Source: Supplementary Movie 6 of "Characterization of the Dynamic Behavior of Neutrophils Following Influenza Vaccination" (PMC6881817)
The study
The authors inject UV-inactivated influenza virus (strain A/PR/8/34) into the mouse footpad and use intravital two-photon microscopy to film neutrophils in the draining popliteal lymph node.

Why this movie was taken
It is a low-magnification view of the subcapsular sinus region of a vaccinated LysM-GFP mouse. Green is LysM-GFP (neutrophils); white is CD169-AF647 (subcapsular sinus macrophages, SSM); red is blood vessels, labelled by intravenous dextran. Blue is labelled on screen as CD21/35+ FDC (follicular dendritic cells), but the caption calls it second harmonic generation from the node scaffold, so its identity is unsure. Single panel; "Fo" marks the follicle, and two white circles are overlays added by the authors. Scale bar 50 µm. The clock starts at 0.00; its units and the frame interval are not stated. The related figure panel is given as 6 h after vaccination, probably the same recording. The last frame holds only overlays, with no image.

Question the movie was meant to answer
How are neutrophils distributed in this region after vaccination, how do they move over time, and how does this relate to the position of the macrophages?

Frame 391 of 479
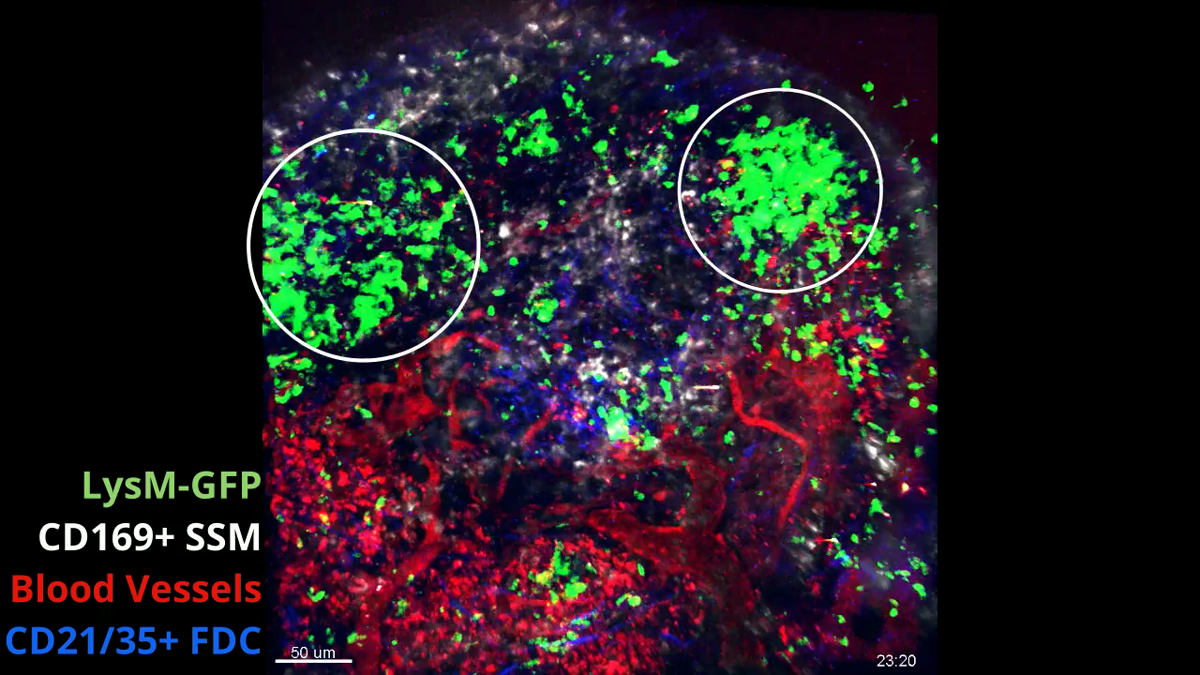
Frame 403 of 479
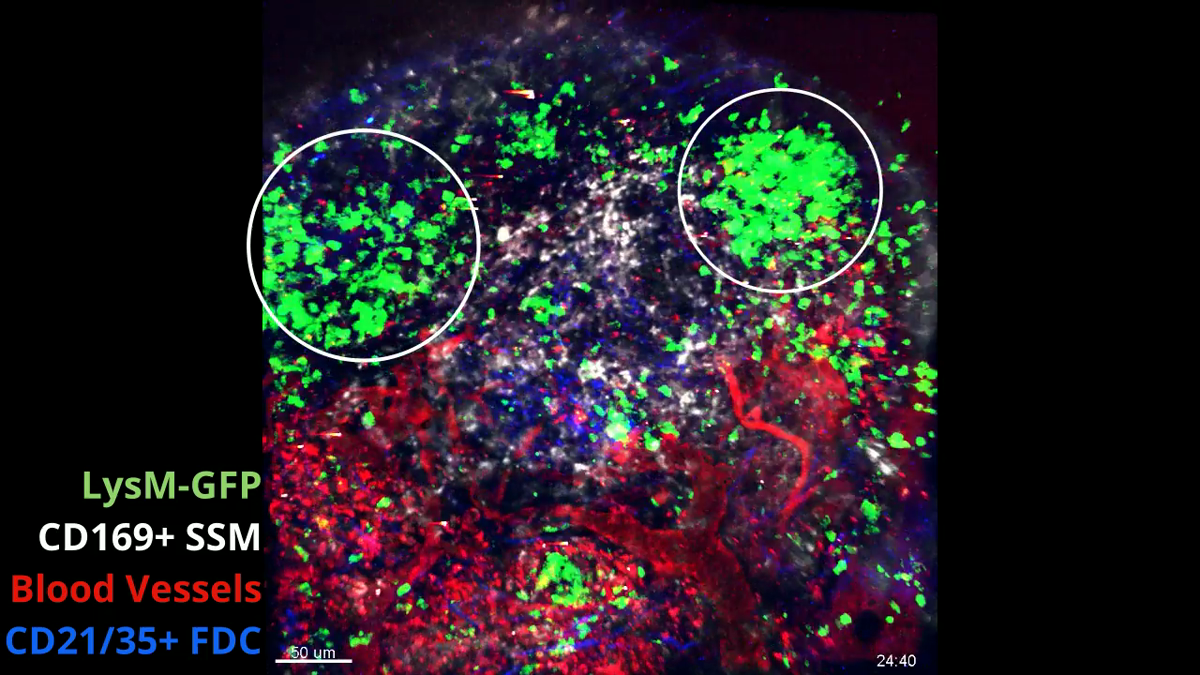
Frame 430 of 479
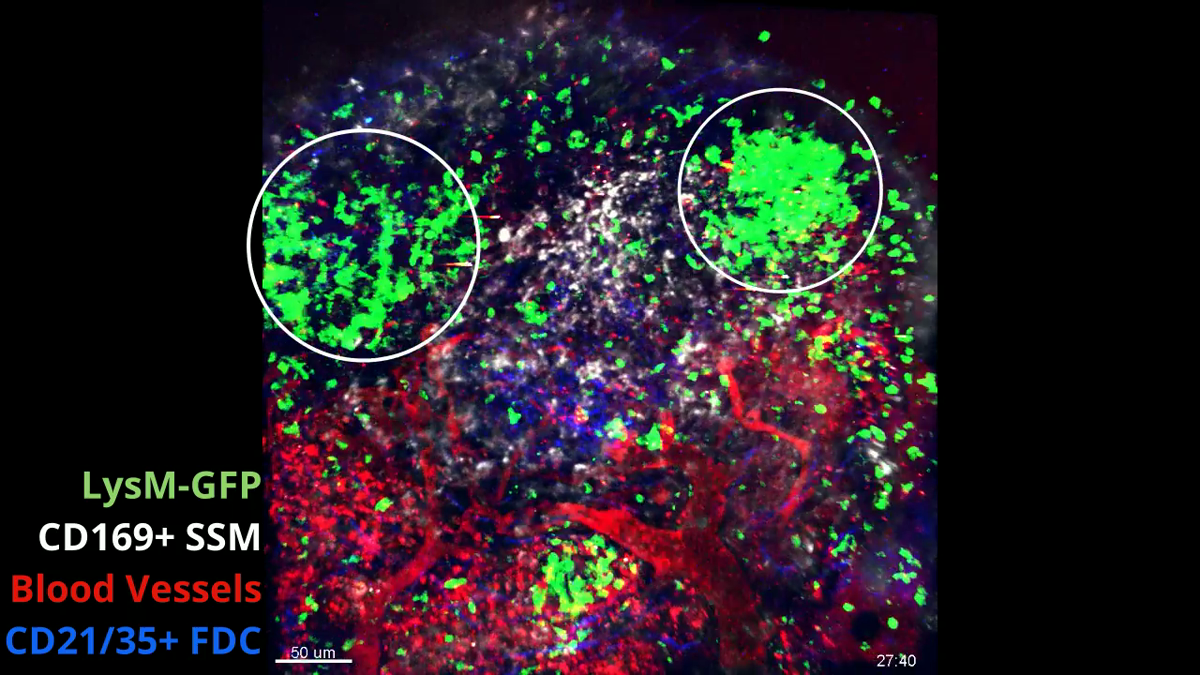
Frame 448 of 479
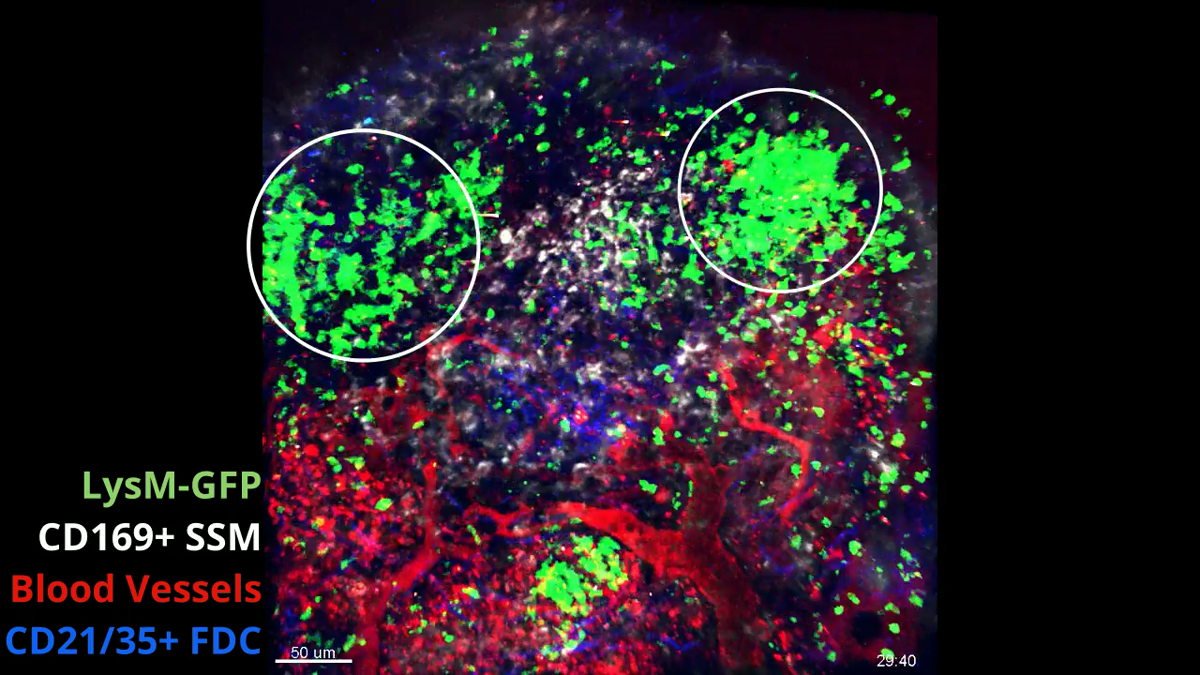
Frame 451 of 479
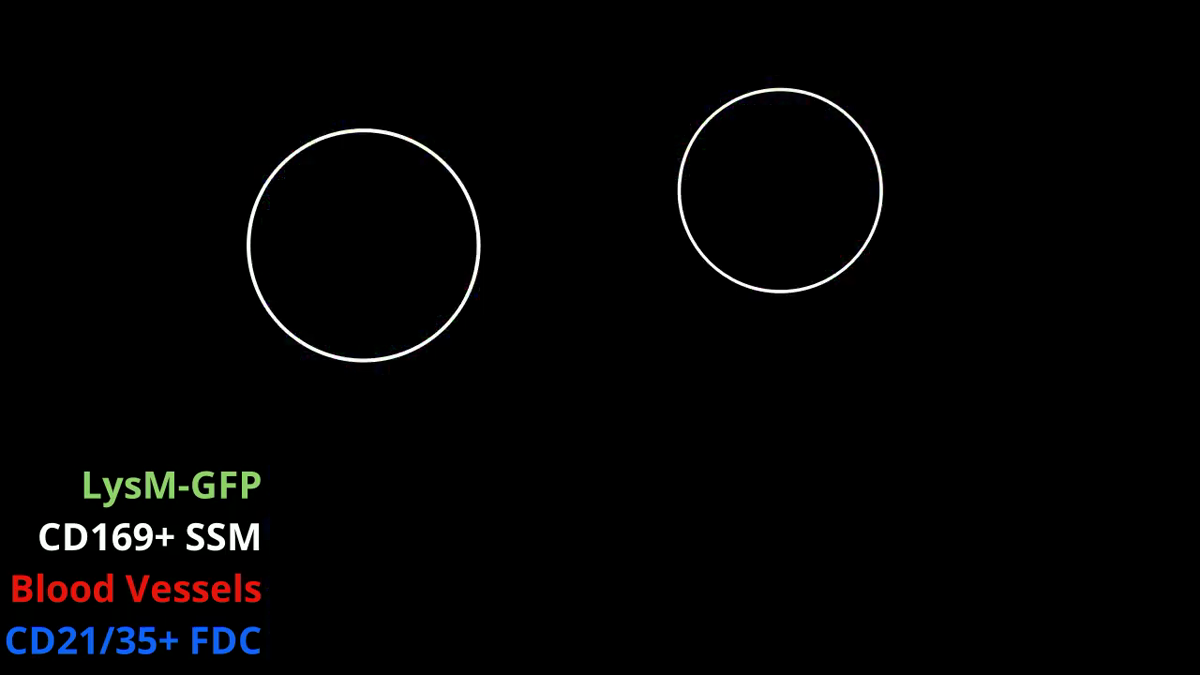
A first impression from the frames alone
Neutrophils form a bounded, ring-like cluster around a dextran-rich centre, away from the capsular macrophages. Frames: scattered neutrophils at this site draw into a clump by about 24:20, open into a rounded ring-like group with dextran-positive spots in and around it by 26:00 to 27:40, then close into a lobed clump. LysM-GFP and dextran signals overlap here more than in the capsular swarms. The background concerns the subcapsular sinus, so this is a second, separate swarm niche. Established knowledge: medullary macrophages respond to inactivated influenza in other work. Inference: neutrophils may be surrounding a dextran-laden or dying phagocyte, or a small vessel. Depth change could exaggerate its size.

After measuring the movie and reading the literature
A late neutrophil cluster deep in lymph node
In one film of one mouse lymph node about six hours after a flu vaccine, neutrophils build up a third, later cluster, deep to the follicle and away from the two capsule-side swarms the authors circled, but it is not a special ring around a dye-rich core, and its cause is untested.

Two things first. The test that would prove a swarm, cells moving inward, was run and showed no inflow, but it also missed inflow in a circled swarm, so it decides nothing. And this is one cluster in one movie.

The authors circle two neutrophil swarms under the capsule. A third gathering does appear deep to the follicle, in tissue full of intravenous dextran. Green area there is almost nil at the start, a compact knot by 9-10 min, nearly flat from 12 to 21 min, then more than fourfold larger by 29.5 min. The clump stays in place while growing about sixfold. Neither of two dextran-rich control regions grew steadily, though one rose transiently about threefold.

One artefact matters. Between about 23:40 and 25:00 the image jumps 2-2.6 px, decorrelates and brightens, as a small change of depth would do. The circled swarms gain 11 and 18% across it; this site gains 82%, and its fastest growth falls there. But it had already doubled from 21 to 23.7 min and kept growing afterwards. Depth probably exaggerates its size without creating it.

The more striking part of the first reading fails. The ring is a clump with gaps; the same search scores as high in both circled swarms. The gaps are poorer in dextran than the surrounding patch in 10 of 11 frames. Green-red overlap is greater than in the capsular swarms, but no greater than dextran-rich surroundings would give by superposition.

The trigger is untested. The site began bright in dextran and somewhat in CD169, bright specks were mildly enriched at 5-9 min, and dextran fell in the footprint. Against this, specks were there from the start, a fixed box shows only a variable fall, and 20-30% of comparable tissue dims as much. Vessel exit and imaging damage remain open, and 'medullary' is inferred.

A similar cluster is present in Movie 4 at 75-135 min, 1 of 4 other movies, but its formation is not seen.

The paper prints this cluster, uncircled, in Figure 6F, while its text places swarms in the subcapsular sinus. It may be among the unnamed curves of Figure 6G. Figures 2-5 were not opened. Swarms in the medullary and interfollicular regions at 3-6 h are already known after inactivated S. aureus (PMC4401519). What is left is one example under another vaccine: a new case of a known kind.

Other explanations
(1) Pre-existing cluster brought into the imaged depth: about 10% as main cause, likely as a contributor. For: image jump, largest step at this site (1.82-fold). Against: knot from 9-10 min, doubling before the main jump, growth after it.
(2) Cells accumulating at or leaving a vessel, as in the Figure 1G hotspot: about 15%, can coexist with a swarm. For: large dextran vessel beside it, SHG-lined strands with GFP cells below, Movie 4 cluster among vessels. Against: the centre is not a dextran-filled lumen.
(3) Neutrophils ringing a dextran-laden cell or small vessel: about 5%. For: gaps persist about a minute. Against: gaps dextran-poor in 10 of 11 frames and equally ring-like in both circled swarms.
(4) As trigger: laser or preparation damage, not excludable; no sham control of this site.
(5) Display effects: the paper builds some neutrophil channels with a trained pixel classifier; whether this movie is one is not stated, but its green is flat and saturated-looking, so edges, gaps and yellow are unreliable at single-cell scale.

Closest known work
PMC4401519 (opened, passages), nearest: after inactivated S. aureus, neutrophils swarm in the medullary region and interfollicular zone between 3 and 6 h, by two-photon. Same: deep-node swarms after a killed microbe at similar hours. Differs: bacteria, inguinal node, particles seen in the swarms. Left as new: only the vaccine and one example. 
PMC8231499 (opened, passages): lymph-delivered neutrophils locate to subcapsular and medullary sinuses, sometimes cluster, and swarm in the medulla after laser injury. Differs: transferred cells, laser trigger. 
PMC6881817 (source, opened): SCS swarms after this vaccine; deep cluster printed but not discussed. 
PMC8298094 (not opened, search listing): zebrafish swarms around a pioneer neutrophil.

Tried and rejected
Ring around a dextran core (not distinctive, dextran-poor in 10 of 11 frames). Special GFP/dextran overlap (no more than local background). Dextran loss as proof of phagocyte removal (not unusual for the field; green masking selects pixels). Specks as a death flash (mild enrichment, several windows tested). Inward flow (no signal, and the positive control failed). Movie 4 as a repeat of formation (cluster already present). A check's printed output was lost and repeated in checks. Searches 25-27 and 31 found no closer paper; titles and abstracts only. The call limit prevented opening Figures 2-5.

